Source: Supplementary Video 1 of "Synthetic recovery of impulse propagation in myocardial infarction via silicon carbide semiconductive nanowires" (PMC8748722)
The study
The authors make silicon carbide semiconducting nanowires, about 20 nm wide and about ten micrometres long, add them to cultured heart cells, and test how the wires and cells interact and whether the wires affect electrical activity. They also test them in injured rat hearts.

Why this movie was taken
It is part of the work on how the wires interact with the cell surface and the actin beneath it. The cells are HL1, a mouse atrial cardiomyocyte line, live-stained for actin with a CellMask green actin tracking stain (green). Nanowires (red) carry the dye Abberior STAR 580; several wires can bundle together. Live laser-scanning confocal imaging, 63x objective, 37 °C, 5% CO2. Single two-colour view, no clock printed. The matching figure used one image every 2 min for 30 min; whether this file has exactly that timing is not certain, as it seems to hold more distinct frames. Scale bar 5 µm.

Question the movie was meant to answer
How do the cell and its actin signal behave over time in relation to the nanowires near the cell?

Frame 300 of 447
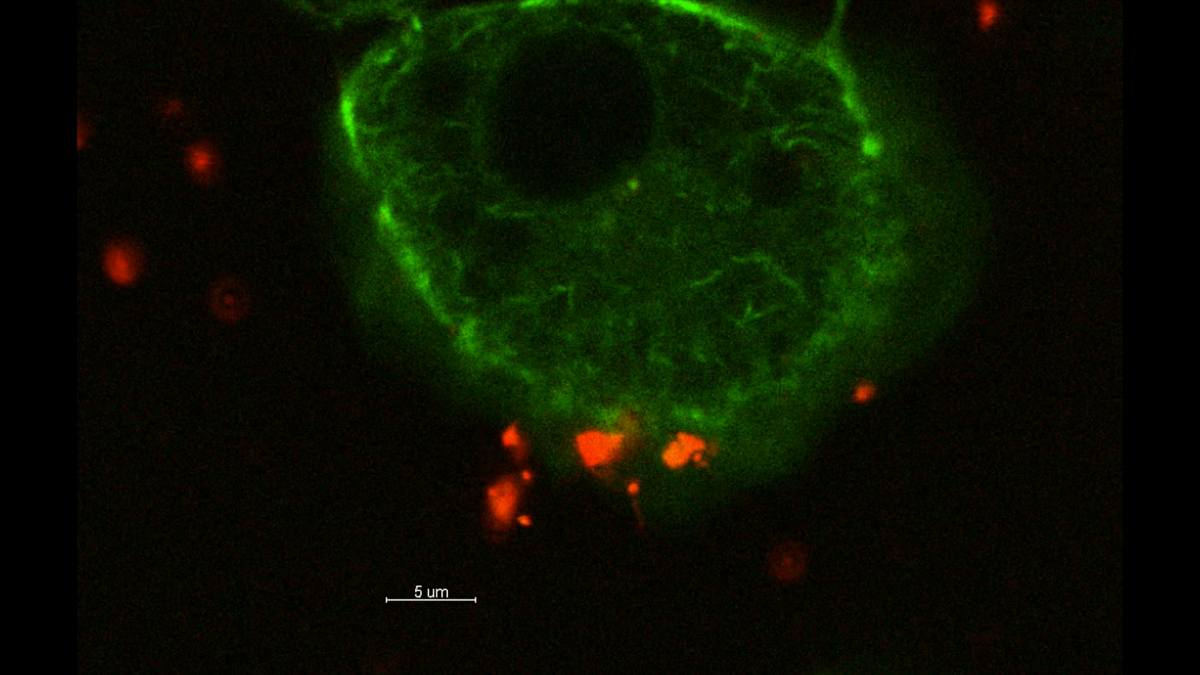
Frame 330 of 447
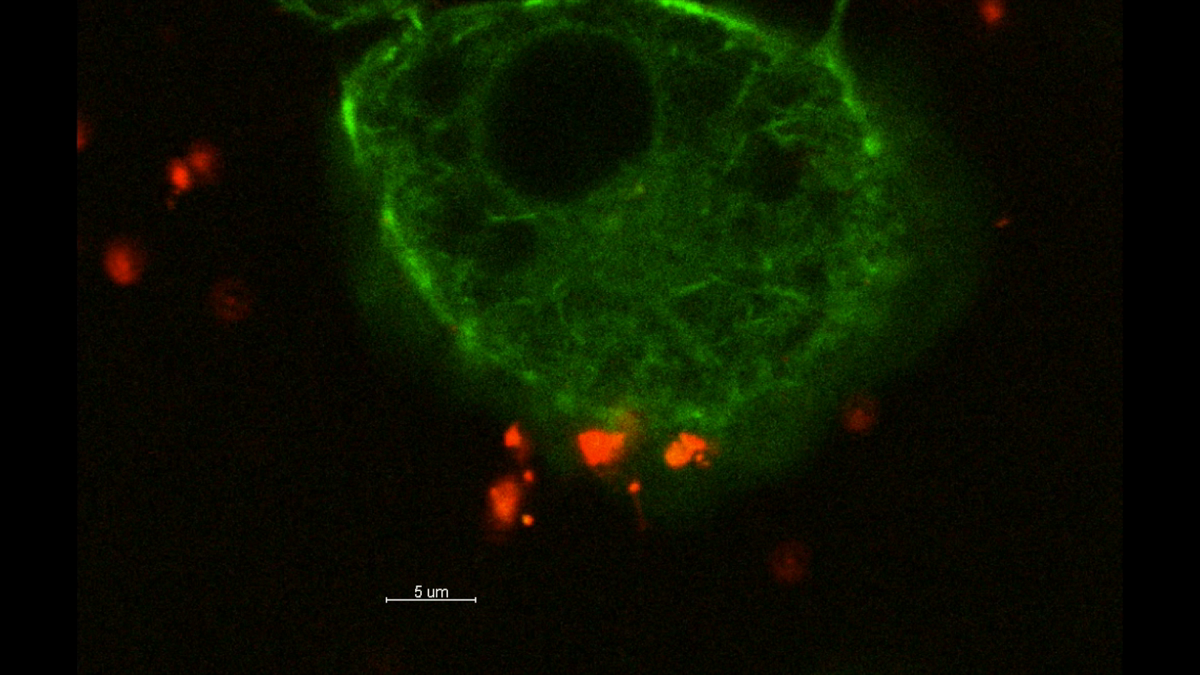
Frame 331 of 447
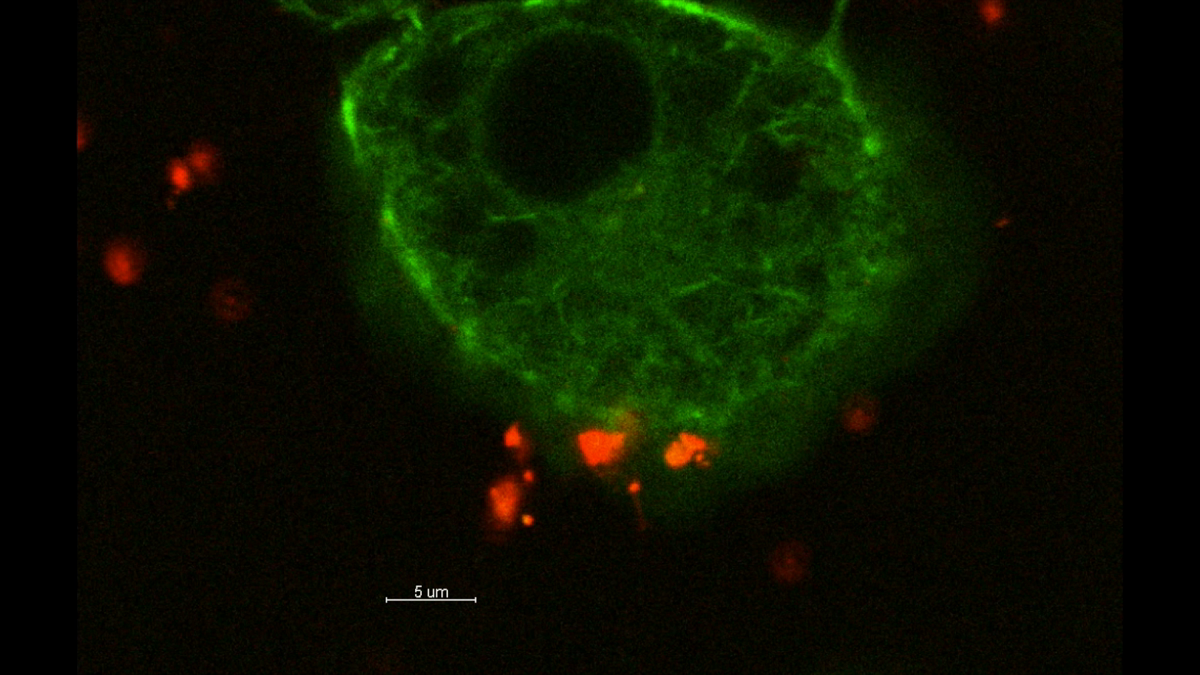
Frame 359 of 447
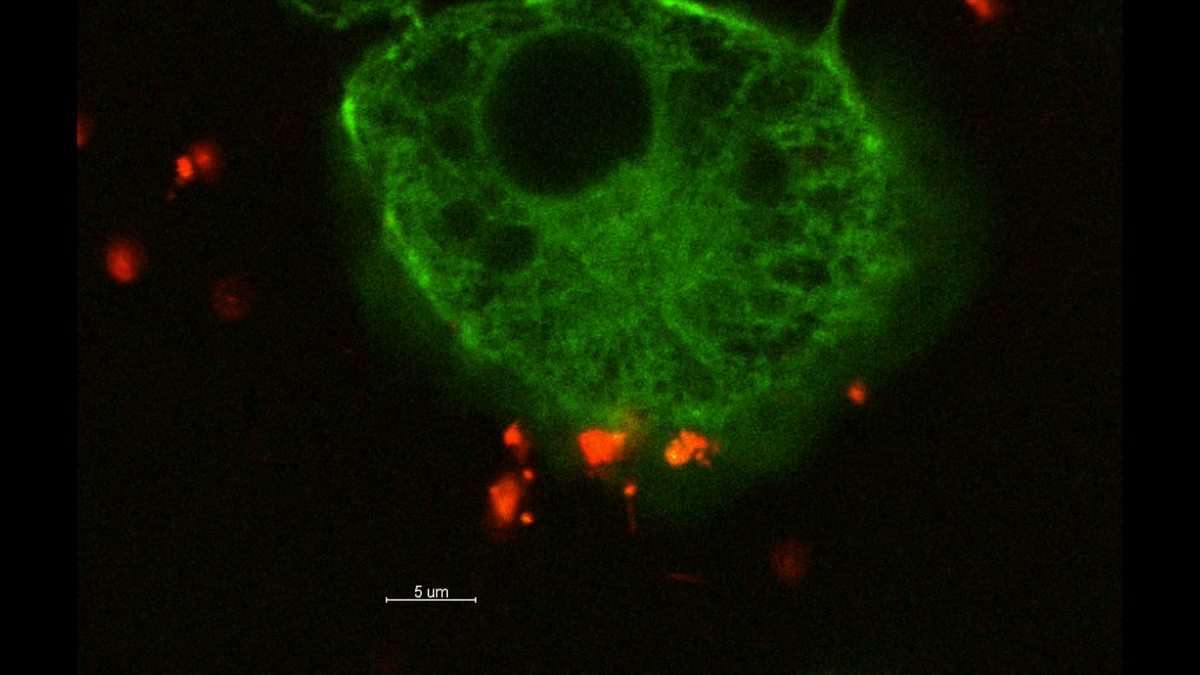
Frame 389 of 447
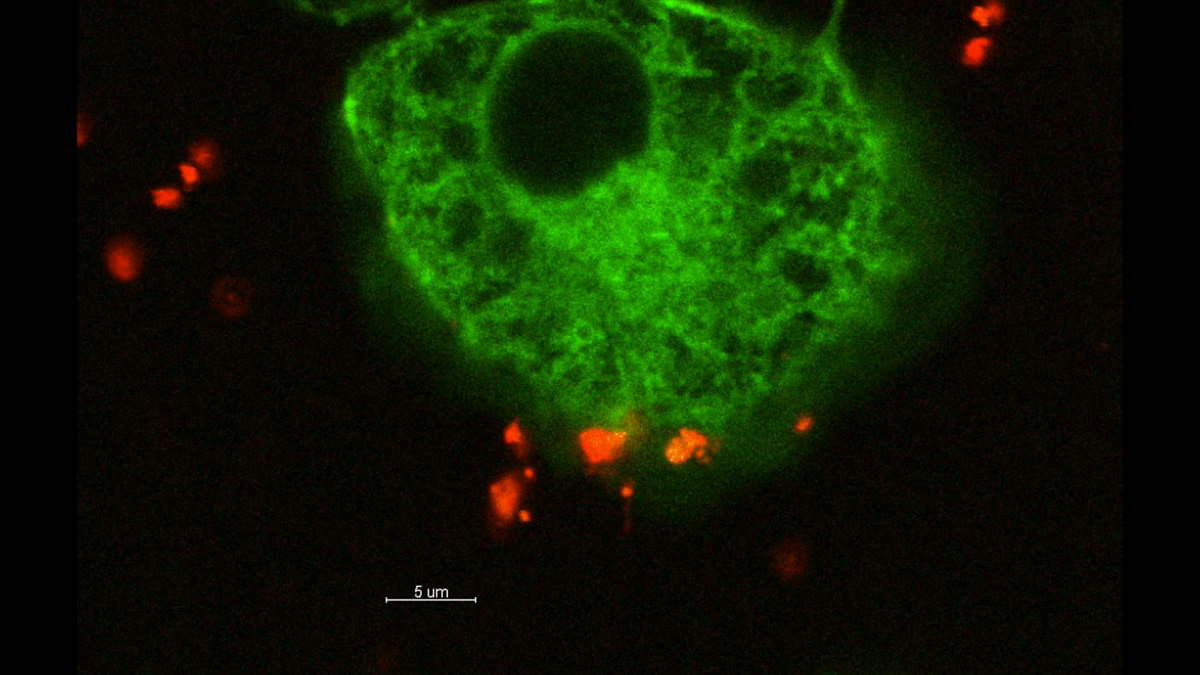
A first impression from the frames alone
Runaway rise of actin-dye signal as a reticular mesh, confined to the cell body. Seen: successive images brighten the cytoplasm in large steps. The notes measured about 1.7x to frame 300, then about 1.5x, 1.7x, 1.6x and 1.3x. Fine rods give way to a mesh rimming dark pockets. The thin margin gains less than a tenth, although it lies in the same section and the same bath. Nuclear profile and distant wire clusters are steady over the later part, so focus does not explain it. Known: an actin probe should favour cortex and bundles, while ER-like membranes fill the cell body and are often sparse in lamellae. Inference: the dye is moving onto internal membranes, or organelle-associated actin is assembling, after a change in permeability, light stress, wire contact or efflux capacity. If so, late signal in this stain cannot be read as F-actin.

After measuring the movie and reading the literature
Actin dye floods the inside of heart cells
In one filmed mouse heart cell, and by eye in a second one pictured in the same paper, a dye meant to mark the actin skeleton goes on to fill an internal mesh and a ring around the nucleus over about half an hour, so its late glow cannot be taken as actin without a second marker.

What is untested comes first: there is no ER marker, phalloidin, viability dye or wire-free HL1 cell here, so neither the identity of the mesh nor its cause can be settled. The numbers come from one cell.

In that cell a live actin stain first brightens everywhere. The file holds fifteen images. After image 10 the behaviour splits. Using bands drawn on image 8 alone, the outermost 1.4 um falls to 0.75 within two images, in 44 of 44 blocks, while the deepest cytoplasm rises 1.57-fold; by image 15 the figures are 0.77 and 5.19. Background stays flat, and late shifts are a pixel or less, so gain, display and lateral drift are excluded. A height change is unlikely but has no z-stack to test it; the nuclear profile did shrink earlier.

The pattern also changes: rods give way to a mesh with dark pockets. The first reader's observation is confirmed, with two corrections. The nuclear rim is present by image 8, before the fast rise, and the nucleus is dim rather than spared.

I favour dye collecting on ER and nuclear-envelope membranes as the cell's dye handling or health changes. That is inferred from shape. By eye, the paper's Fig. 3b shows a second HL1 cell with the same mesh and a thin closed nuclear ring, without comment in the passages read. So 2 of 2 displayed HL1 cells show it; the myofibroblast process does not. The main rival, actin growing on the ER as the cortex empties, fits the edge dimming, but the published response reverses in minutes. The nearest paper opened reports a cytochalasin-based dye at the nuclear envelope, read as actin; the time course and edge-to-interior switch are what is left as new.

What of the claim that actin comes to cover about 30% of a wire? In this movie most of the green rise on two on-cell wire clusters is matched beside them, yet one cluster gains somewhat more than its surroundings throughout, and an off-cell cluster drifts by a similar amount. A threshold measure also climbs in wire-free cytoplasm. The HL1 measure therefore needs correcting for total dye, but local actin on wires is not excluded, and Fig. 3c was not reanalysed. In the myofibroblast movie on-wire green rises while its surroundings stay flat, which favours the authors there.

Bulk assays show no loss of viability or ROS rise with wires, against general wire toxicity but silent on laser exposure. Light, wires and efflux remain open.

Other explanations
1. Real actin assembly on ER and nuclear envelope (calcium/INF2 reset type), about 25%. For: edge dims in 44/44 outermost blocks while the inside rises; the published response combines ER and perinuclear filaments with cortical loss, after membrane or laser damage. Against: that response reverses within minutes; here five images show no reversal and cortex recovers. Untested: calcium, LifeAct.
2. Continued dye loading or reduced efflux, with free dye and ordinary actin, about 10%. For: all regions rise through image 10; nucleus brightens later. Against: edge falls and the pattern is replaced.
3. Focus change or rounding, about 8%. For: edge dimming, earlier nuclear shrinkage. Against: wires and outline fixed, deep gain x5, similar outcome in Fig. 3b. No z-stack to test it.
4. Gain, display or encoding, about 2%. Background and lamella flat, edge falling.
Wire versus light as trigger: untested.

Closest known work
Nearest, PMC1481536 (opened): cytochalasin D-BODIPY in live HeLa accumulates in perinuclear cytoplasm and across the nuclear envelope, interpreted as actin. Same: a small actin-binding dye giving that pattern. Different: another dye, punctate, no runaway time course or edge dimming.
PMC5140269 (opened): calcium-mediated actin reset, with ER-wide actin and cortical loss; reverses in minutes, confirmed with LifeAct and phalloidin.
PMC12684325 (opened): SiR-actin needs verapamil in U-2 OS; transporters set dye level. No ER mesh in passages read.
PMC5333412 (opened): amine silicon nanowires enter by membrane wrapping; no dye shift in passages read.
PMC8647181 (opened, not informative). PMC12868199, PMC12550048 (abstracts only): nuclear actin rim; actin around damaged mitochondria.
PMC8748722 (opened): source, pictured unremarked.
Left as new: the time course and edge-to-interior switch for this commercial stain in 1 measured HL1 cell. My searches found no such report; they cover titles and abstracts only.

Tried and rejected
Gain or display change, images 10-15: rejected. Late drift: rejected. Wire-centred spread: not seen.
Edge dimming as a mask-selection effect: rejected with masks from image 8.
Co-localisation critique, tested and narrowed. Fixed threshold 60: wire pixels 0.1 to 41%, wire-free cytoplasm 0.3 to 88%. But rises beside the same wires (raw green): cluster 'mid' +24.6 then +4.9 against ring +20.6 then +8.6; cluster 'right' +43.1 then +9.9 against ring +34.9 then +6.5 (images 1-10, then 10-15). So most of the rise is shared with the surroundings, but 'right' exceeds its ring in both periods and 'mid' in the first: some local gain on wires is not excluded. An off-cell cluster also rose +18.0 then fell 8.9, so differences of this size are within wire-signal drift.
Video 2 speaks against the critique for myofibroblasts: on-wire green 87.4 to 123.0, ring flat, wire red 117 to 150, off-cell green/red not rising (0.18 to 0.15).
Figure files were not in the sandbox, so Fig. 3b could not be measured.

